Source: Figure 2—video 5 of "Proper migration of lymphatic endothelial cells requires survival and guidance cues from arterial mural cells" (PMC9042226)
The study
The authors film living, anaesthetised zebrafish embryos and remove chosen cells or block signals to study how lymphatic endothelial cells (LECs) move in the trunk along arterial intersegmental vessels (aISVs), and how mural cells (MCs) on those vessels relate to this.

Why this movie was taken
It belongs to a test separating the role of arterial endothelial cells from that of MCs. In a 2 days post fertilization Tg(flt1:YFP);TgBAC(pdgfrb:GFP);Tg(-5.2lyve1b:DsRed2) embryo, an aISV with an LEC along it was targeted by two-photon laser at its two ends, after MCs had appeared. Magenta: flt1, arteries. Green: pdgfrb, high in MCs, lower in surrounding mesenchyme. Grey/white: lyve1b, veins and lymphatics. Single panel, confocal stack projections; the ablated vessel is not marked in the frames. The printed clock runs from 00:00:00 to 04:48:38 'pa' (presumably post ablation, h:min:s). No scale bar in the frames.

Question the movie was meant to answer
What do the LECs, the MCs and the targeted artery each do in the hours after arterial endothelial cells are ablated?

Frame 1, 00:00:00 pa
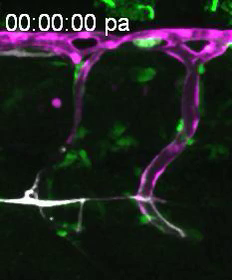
In the zebrafish trunk, arterial intersegmental vessels (aISVs) carry blood dorsally from the aorta to the dorsal longitudinal vessel. LECs that have left the veins gather at the horizontal myoseptum, then migrate dorsally and ventrally, mostly along aISVs, to build the lymphatic network. Earlier work implicates chemokine signals (Cxcl12) in this guidance (PMC11457512), but MCs also settle on aISVs and could supply cues or support. Damaging arterial endothelium after MCs have arrived asks whether LECs still need the artery itself.

Here two flt1-positive aISVs drop from the dorsal vessel. One is wide, with a clear lumen, and continuous to the myoseptum. The other is thin and dim, and its flt1 signal stops short of the myoseptum, so it is probably the targeted vessel. Its dorsal root still looks connected: two flt1-positive walls around a darker centre run up to the dorsal vessel, and a flt1-rich body meets the root from the other side. A separate rounded flt1-positive body nearby could be a fragment of a dying cell.

Strongly lyve1b-positive LECs span the myoseptum. One sends a short process dorsally toward the broken artery, and slender processes extend ventrally, including one beside the intact aISV. Compact pdgfrb-high cells hug both arteries, probably MCs, so some have survived near the damage; the dimmer scattered cells are probably mesenchyme. Whether the LECs advance or withdraw cannot be judged yet.

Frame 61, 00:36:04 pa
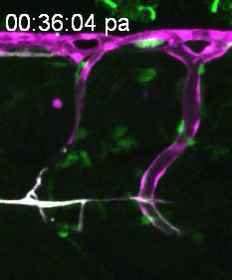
The LEC at the myoseptum keeps its hold on the damaged side and strengthens its dorsal process. Over these 36 minutes that process gains lyve1b signal and a small swelling partway along, and the part that carries clear signal reaches about half as far again toward the arterial stump. Probably cytoplasm is moving into a thin protrusion while its tip extends, since the process base stays where it was. The first part of a ventral process from the same region also thickens, so the activity is not specific to the broken artery. The LEC process beside the intact aISV thins and draws back by about a quarter of its length, so withdrawal also occurs where the artery is whole; it may be ordinary probing.

The arterial stump narrows a little in its upper part but neither regrows across the gap nor retracts, probably because a segment without flow is collapsing. The pdgfrb-high cell at its dorsal end changes shape but stays attached, and the pdgfrb-positive cells beside the gap remain. Short-term LEC protrusion therefore does not require continuous flt1-positive endothelium, though whether these cells support it is untested here.

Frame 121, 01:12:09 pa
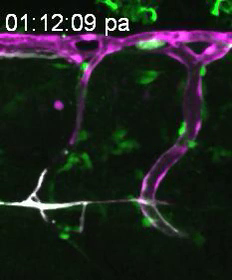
The LEC at the myoseptum consolidates its dorsal process on the damaged side rather than lengthening it much. The swelling seen earlier is gone by about 54 minutes, and by 01:12 the process is thicker, straighter and evenly lyve1b-positive almost to its tip. This fits cytoplasm spreading along an established protrusion, perhaps under tension from an anchored tip. The tip still lies short of the arterial stump, and the base of the process has not moved. Beside the intact aISV, the other LEC process shortens further by 54 minutes, to about two thirds of its starting length, and then shows only a faint new tip, so it has not recovered.

The stump's upper part thins and dims slightly while its lower end brightens, without bridging the gap. This is consistent with an unperfused segment collapsing while endothelial cytoplasm gathers at its lower end. The flt1-rich body that meets the root from the other side also begins to shrink. At the stump's dorsal end the pdgfrb-high cell gathers into a compact, brighter body as its tail along the vessel fades; it could be retracting, stressed or preparing to divide. The pdgfrb-positive cells near the gap persist, so the LEC has kept its process for over an hour with these cells nearby but without a continuous artery.

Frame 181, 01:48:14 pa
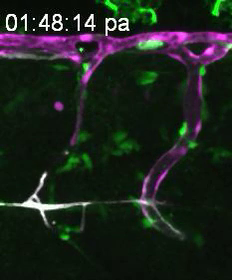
The LEC at the myoseptum holds its dorsal process on the damaged side but stops advancing. The process stays strongly lyve1b-positive while its tip becomes blunter and ends marginally further from the arterial stump, a retreat small enough to be ordinary probing. Meanwhile the same region's strongly labelled ventral process about doubles in length, so the LEC remains motile and is probably not failing from laser injury. The thick part of the LEC along the myoseptum starts to thin at the end away from the dorsal process. Whether the dorsal pause reflects a missing arterial cue cannot be told, because the LEC process beside the intact aISV, after a brief gain at 01:30, also makes no clear net advance.

The damaged artery loses substance at its root: the flt1-rich body that met the root from the other side has mostly gone by 01:48, so the stump now hangs mainly from one branch. The stump thins further along its middle, but its lower end stays in place and bright, so the endothelium is probably collapsing in calibre while still anchored, with no regrowth across the gap. The pdgfrb-high cell at its dorsal end stays attached and undivided, with a thin extension along the vessel, which weakens the earlier ideas of retraction or imminent division. The pdgfrb-positive cells beside the gap keep their places, so they remain a possible source of support for the LEC.

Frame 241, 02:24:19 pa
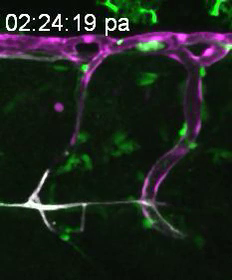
The LEC at the myoseptum resumes modest outgrowth on the damaged side. By 02:24 its dorsal process has regained and slightly passed the ground it lost, with a straighter shaft and a tip closer to the arterial stump. This supports reading the earlier retreat as probing rather than loss of guidance. Its ventral process also lengthens, reaching toward a pdgfrb-positive cell, while the LEC process beside the intact aISV makes no net gain. Protrusion therefore continues without a continuous artery, though the base of the LEC process has not moved off the myoseptum.

The stump's remaining dorsal branch keeps two flt1-positive walls around a darker centre, and the dark centre now reaches slightly further down toward the point where the vessel had looked solid. A lumen therefore persists near the dorsal vessel and may be extending, while the thin segment below continues to dim. The flt1-rich body on the other side of the root has shrunk to a thin streak. The stump's lower end is bright but still does not bridge the gap. The pdgfrb-high cell at the root becomes more compact but stays attached, and those beside the gap persist, leaving MC support possible but unproven.

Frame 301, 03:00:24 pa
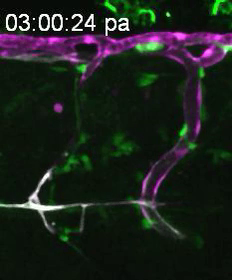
The damaged artery loses its thin middle segment, while the pdgfrb-positive cells stay and the LEC keeps extending. Between 02:24 and 02:42 flt1 signal vanishes from most of the stump, leaving a short dorsal stub that shortens only slightly afterward. The endothelium probably lost its lower anchor and recoiled or retracted; the stub's bright tip at 02:42 and the lack of new flt1-positive fragments favour this, though membrane rupture with YFP loss remains possible. The earlier anchored state was therefore temporary.

A thin pdgfrb-positive strand, faintly present beside the vessel before, now runs alone along its former path and looks more continuous by 03:00. It is probably an MC process; in regressing rat corneal vessels, matrix sleeves can still hold mural-type cells after a week (PMC6863948). The pdgfrb-high cell stays at the stub.

The LEC's dorsal process lengthens by about 15%, mostly in the same 18 minutes that the artery is lost, and its tip bends toward and meets the pdgfrb-positive cells beside the gap in projection. Meanwhile the thick part of the LEC along the myoseptum draws back toward the base of this process, so the cell may be redistributing its cytoplasm dorsally. The LEC therefore tolerates this artery loss for at least 18 minutes, consistent with MC support but not proof of it.

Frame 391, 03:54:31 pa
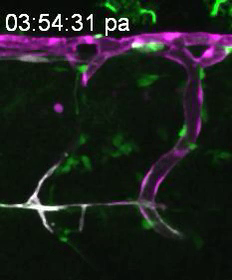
The LEC on the damaged side extends its dorsal process by about another quarter although the artery's middle segment is gone. The lyve1b-rich part advances gradually, and by 03:54 it is thinner and straighter, running alongside the pdgfrb-positive cells beside the gap toward the small spot ahead of its old tip. Probably cytoplasm is following a fine leading protrusion. This strengthens the case that the LEC does not need adjacent flt1-positive endothelium over about an hour, while MC guidance remains plausible but untested. The process base stays at the myoseptum, and the process beside the intact aISV makes no clear gain. The thin strand joining the LEC to the intact aISV along the myoseptum brightens and becomes richer in flt1, perhaps an arterial sprout or a flt1-expressing axon beside a lyve1b-positive process.

The arterial stub, little changed at first, pushes out a faint flt1-positive tip by 03:36. By 03:54 a brighter tip points ventrally along the old path, possibly early regrowth. The attached pdgfrb-high cell persists at the stub, but the lower part of the thin pdgfrb-positive strand fades from below, suggesting that an MC process is retracting or thinning rather than stably marking the lost vessel.

Under the dorsal vessel, a long lyve1b-positive strand that had reached the stub's root gathers into a spindle-shaped body by 03:54, probably a cell pulling in its extensions.

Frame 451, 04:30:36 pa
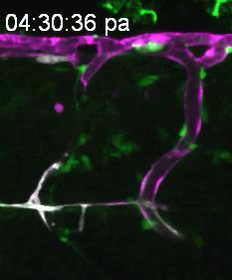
The LEC on the damaged side now consolidates its dorsal process instead of advancing much. By 04:30 the shaft is thicker and more strongly lyve1b-positive, with a small swelling at its end where it bends against the pdgfrb-positive cells beside the gap. Cytoplasm is probably accumulating behind the fine leading stretch, as it did earlier. The ventral process thins and its strongly labelled part draws back by about a third, so the LEC may be shifting resources dorsally, or simply probing.

The arterial stub remodels more than it regrows. Its solid bright tip opens into two flt1-positive walls by 04:12, then tapers to a fine point by 04:30 with little net advance. The lumen is probably extending from the dorsal vessel behind a tip that may be sprouting. The pdgfrb-high cell stays attached while its strand shortens further from below.

Under the dorsal vessel, the elongated lyve1b-positive cell shifts toward the stub's root and becomes more compact, with a thin leading extension. It is probably a migrating LEC, though a venous origin cannot be excluded.

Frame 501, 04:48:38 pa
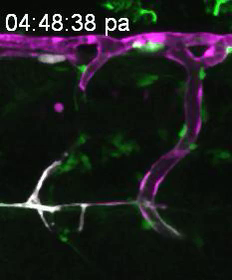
In the last 18 minutes, the LEC on the damaged side holds its dorsal process: the terminal swelling smooths into an evenly lyve1b-positive shaft, probably as cytoplasm spreads forward, and the end still rests against the pdgfrb-positive cells beside the gap. Over the whole movie this process has grown to more than twice its first clearly labelled length, about half as long again since 02:24. The thick part of the LEC along the myoseptum has meanwhile withdrawn toward the process base and now ends bluntly. The LEC has not left the myoseptum, so this is sustained extension with redistribution of the cell, not yet migration of the whole cell along the vessel path.

The arterial stub lengthens slightly while narrowing. Its fine point becomes a blunter flt1-rich end above two clear walls, so the artery is remodelling, perhaps regrowing, but does not bridge the gap. The pdgfrb-high cell stays at the stub, and the remaining upper part of its strand changes little. Under the dorsal vessel, the lyve1b-positive cell withdraws its leading extension and rounds up, so its earlier approach may have been only probing.

Over nearly five hours, pdgfrb-positive cells outlast the lost arterial segment and the LEC extends its process to them. This fits MC support, but showing that MCs are required needs their removal.

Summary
In the zebrafish trunk, LECs at the horizontal myoseptum extend along aISVs, which can supply chemokine cues and which carry MCs that may also guide or support them. At 00:00 the probable targeted artery was a thin stump ending short of the myoseptum. An LEC reached toward it, and pdgfrb-positive cells lay beside the gap. The LEC thickened and lengthened its dorsal process by 01:12, paused around 01:48, and resumed outgrowth by 02:24. A flt1-rich body at the stump's root shrank away by about 02:24, and between 02:24 and 02:42 the artery lost its thin middle segment, probably by recoil or rupture, leaving a dorsal stub. The pdgfrb-positive cells stayed, although a thin pdgfrb-positive strand along the old path later shortened from below. From 02:24 to about 04:12 the LEC process grew by about half its length alongside the cells at the gap, then held to 04:48, while its thick part along the myoseptum drew back toward the process base. The stub, which kept a lumen from the start, widened and lengthened slightly without bridging the gap. The neighbouring artery stayed intact, and the ventral LEC process beside it shortened by about a third in the first hour, with only a brief recovery at 01:30.

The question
This movie answers the question partly. After arterial damage, the artery loses most of its remaining length (present at 02:24, absent by 02:42 and still at 03:54) and its stub remodels. The pdgfrb-high cell at the stub and the pdgfrb-positive cells at the gap persist through 04:48. The LEC keeps extending its process beside them (compare 02:24, 03:54 and 04:48), so continuous arterial endothelium is not needed for this over about two hours. In the paper's control-ablation movie an LEC process likewise climbs dorsally, and in its MC-ablation movie the process tip stays almost still, so the present result fits MC support. It cannot show by itself that MCs are required, because none were removed here, and residual arterial cues or matrix could remain. The gap cells are also dimmer than the MCs on the intact artery, so some may be mesenchyme. Only one vessel is seen, and no whole LEC leaves the myoseptum.

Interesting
1. The stub widened from a narrow root, whose two flt1-positive walls were already visible at 00:00, into a broader tube with a blunt, flt1-rich end (02:42 to 04:48). Pressure from the dorsal vessel may inflate it before regrowth. The lumen is fairly certain, regrowth less so. Longer imaging with labelled blood cells, and stopping the heartbeat, would test this.

2. The thin myoseptal strand between the LEC and the intact artery brightens from about 03:18 and becomes richer in flt1, without a clear loss of lyve1b signal. An arterial sprout or a flt1-expressing axon may be growing along a lyve1b-positive process; spinal neurons are known to express flt1 (PMC5234075). The gain is clear but its source is not, since projection overlaps structures. Single optical sections with a neuronal reporter would separate these.

3. The lyve1b-positive cell under the dorsal vessel was a long strand reaching the stub's root until 03:36, then gathered into a compact, rounded body by 04:48. It may be pausing, preparing to divide, or responding to the injury. The shape change is clear but its cause is not. A nuclear reporter, longer filming and unablated controls would help.

